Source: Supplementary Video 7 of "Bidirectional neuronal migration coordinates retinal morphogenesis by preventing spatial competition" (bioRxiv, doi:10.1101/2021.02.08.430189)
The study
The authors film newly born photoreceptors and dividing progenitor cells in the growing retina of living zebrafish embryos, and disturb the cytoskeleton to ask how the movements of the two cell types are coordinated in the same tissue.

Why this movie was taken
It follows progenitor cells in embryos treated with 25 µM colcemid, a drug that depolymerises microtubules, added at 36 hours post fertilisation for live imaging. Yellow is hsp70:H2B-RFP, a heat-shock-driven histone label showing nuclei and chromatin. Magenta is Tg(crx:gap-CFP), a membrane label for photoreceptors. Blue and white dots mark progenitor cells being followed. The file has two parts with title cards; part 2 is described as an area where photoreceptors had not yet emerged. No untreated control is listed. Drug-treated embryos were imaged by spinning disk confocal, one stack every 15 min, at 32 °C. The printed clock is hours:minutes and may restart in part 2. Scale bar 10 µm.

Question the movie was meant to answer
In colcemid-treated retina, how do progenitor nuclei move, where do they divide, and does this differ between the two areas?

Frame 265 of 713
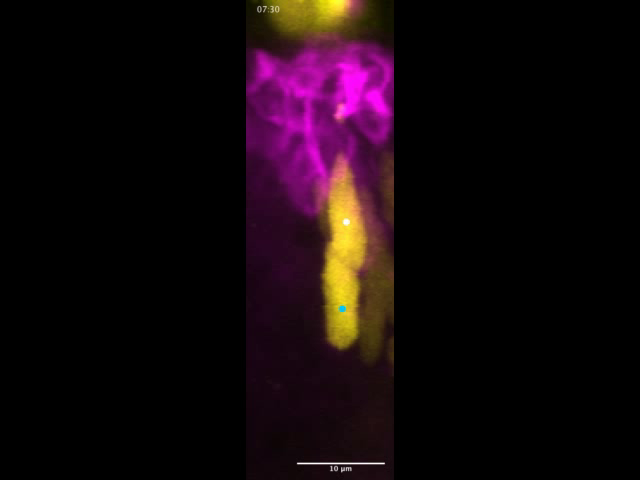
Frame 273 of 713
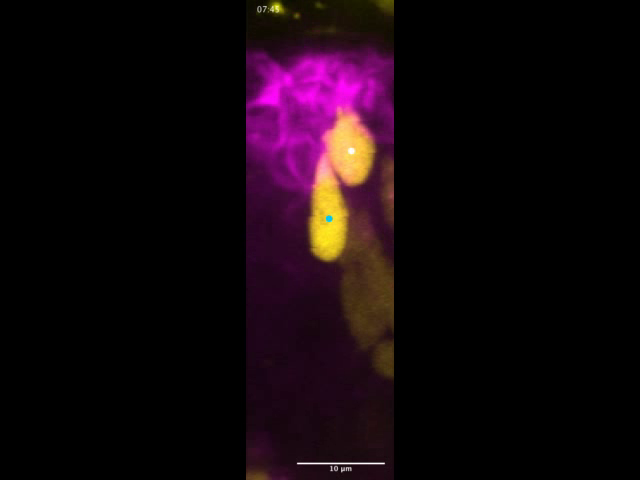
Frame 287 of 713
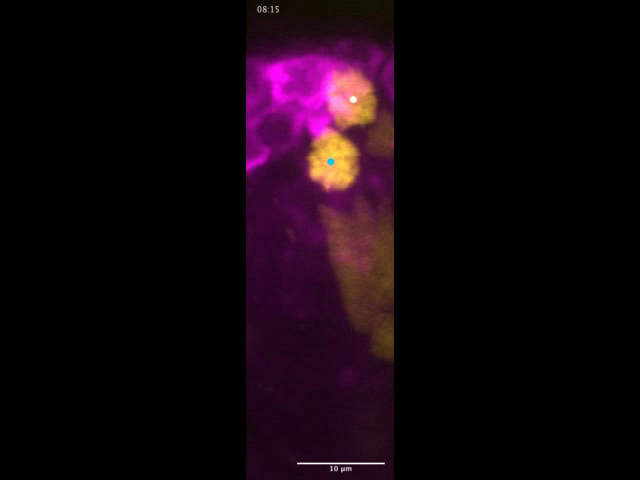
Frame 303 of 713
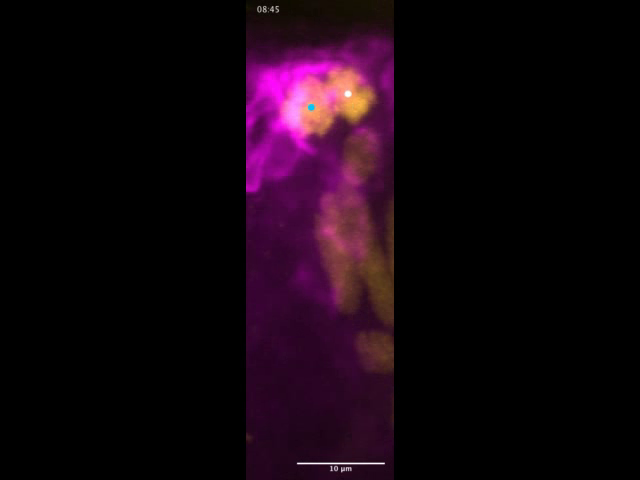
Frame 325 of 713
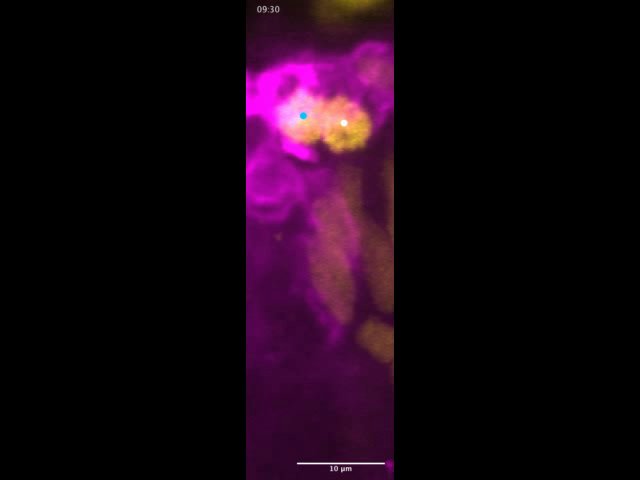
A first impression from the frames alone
Apical movement continues after chromatin has condensed. Seen: at 08:15 this cell is rounded with clumped H2B-RFP about 12 µm below the boundary, and over the next 30 minutes its chromatin rises about 6 µm and slides past its partner while the boundary does not rise. Established: the apical run is normally a G2 event finished by mitotic entry. Inference: in a crowded layer the mitotic programme can start on time even though the cell has not arrived, and a rounded cell still has a force that drives it apically, probably cortical actomyosin. The timing of condensation appears uncoupled from arrival.

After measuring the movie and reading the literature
One condensed nucleus still climbs in crowded retina
In one of four marked progenitor cells filmed in microtubule-depleted zebrafish retina, the chromosomes had already condensed below the surface and then rose about 6 µm further over 30 minutes, while an equally condensed neighbour later sank about 7 µm; what moved them was not tested.

What drives this movement was not tested, and cannot be tested here: there is no myosin or envelope marker, no depth information and no untreated control. What can be said concerns one cell of the four marked.

In developing retina a progenitor nucleus normally runs to the apical surface in G2 and then divides. In colcemid-treated tissue crowded with photoreceptors, the blue-marked nucleus changes between 08:00 and 08:15 from a smooth oval to a rounded, clumped mass. It is then 11.8 µm below the outer edge of the photoreceptor layer. At the next three timepoints it is at 8.0, 5.6 and 5.0 µm. The 30 min rise is 5.9-6.4 µm however the edge is defined, and the photoreceptor texture does not move upward enough to explain it. Deep nuclei gave contradictory drift estimates; on the worst one, 4.5 µm remains.

The simplest account is that an ordinary apical run, already slowing from 0.43 to 0.2 µm/min, overlapped mitotic entry. The source reports that progenitors met a photoreceptor barrier and entered mitosis subapically. A marked cell in the photoreceptor-free area rounded only after touching the surface. That is one cell against one, and another cell in that area divided by 01:15, so the drug may not have acted equally.

Several measurements count against an apically directed force. The white partner, equally condensed, sank from 4.1 to 11.4 µm between 08:45 and 10:45. Blue itself slid sideways and later lost 0.8-2.0 µm of its gain. White's own rise after first clumping was only 2.5-3.3 µm. The two other marked cells do not show the event. Shoving by neighbours therefore remains a serious rival, and a prophase cell with an intact envelope would make the event ordinary.

The source's Fig. 5G marks this very cell as a subapical mitosis at 08:15, and its later panels show it nearer the surface. The passages found do not comment. The summary drawing places mitotic pairs beneath the photoreceptor layer. Subapical mitotic entry stands; the arrowed cell simply did not stay there.

The nearest opened precedent is the fly wing disc, where directed apical movement accompanies mitotic rounding and mitotic nuclei lie deeper in denser tissue (PMC7342018). It contrasts this with zebrafish, said to move in G2 before rounding. What is left as new is one zebrafish cell. Two cited papers, Strzyz 2015 and Yanakieva 2019, could not be read and may already contain it. The practical caution, from two cells, is that arrested mitotic cells can shift 6-7 µm after entering mitosis.

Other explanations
1. Passive rearrangement by neighbours. FOR: condensed white sank about 7 µm from 08:45 to 10:45; blue slid sideways while rising. AGAINST: most of blue's rise precedes white's sinking and continues an earlier directed run. About 30% as sole cause.
2. Drift, tilt or projection change. FOR: no z data; whole-field jumps occur (09:00-09:15: deep nuclei +23 to +25 px, photoreceptors +7 to +11 px); deep-nucleus drift estimates disagree. AGAINST: the rise relative to the photoreceptor edge is 5.9-6.4 µm whatever threshold is used. About 5% as sole cause.
3. Prophase with envelope still intact, so still the ordinary late-G2/prophase run. FOR: no envelope reporter. AGAINST: ragged rounded outline at 08:15 suggests prometaphase, without proof. About 35%; overlaps the best explanation and would make it ordinary.
4. Apoptosis: no fragments, no loss of the mass for 2.5 h. FOR: projected area does shrink from 29 to 22 µm2. Under 3%.
(Rivals 1-2 compete with the best explanation; 3 refines it.)

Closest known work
NEAREST, opened: PMC7342018, fly wing disc. Same: pH3-positive nuclei away from the surface in denser tissue; directed apical movement 14-18 min before metaphase together with cortical myosin enrichment and rounding. Differs: fly, intact microtubules, force tested (Rok, Dia). It states that zebrafish and mammalian movement occurs in G2 before rounding. Left as new: one zebrafish retinal cell, under colcemid and crowding, that rises after visible condensation.
PMC2791877 (opened): zebrafish retina; under colcemide nuclei make directed G2 runs and arrest in M phase at the apical side. Same tissue and drug; arrival is described before arrest.
PMC11659106 (opened): crowding slows the apical run in mouse forebrain; condensation before arrival not in the passages read.
PMC5356445 (opened): subapical divisions in zebrafish brain, a distinct progenitor type.
PMC7615048 (opened): fly crowding model that assumes apical arrival before mitosis.
Strzyz 2015 and Yanakieva 2019, cited by the source, were not found by search and not opened; either may already show this.

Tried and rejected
Texture as a condensation clock in part 2: too noisy, flat at 0.06-0.09; shape used instead. Blue segmentation at 07:30 failed (touching nuclei), not used. Deep nuclei as a drift reference: rejected after a masked, wider search disagreed with the first one for 08:15-08:30 (+21 against -3 px). My first statement that deep nuclei move about 1.5 µm with the cell is therefore withdrawn as a measurement and kept only as a worst case. S5 and S1 as controls: no chromatin label. Frame splicing: only the expected hold of each timepoint.

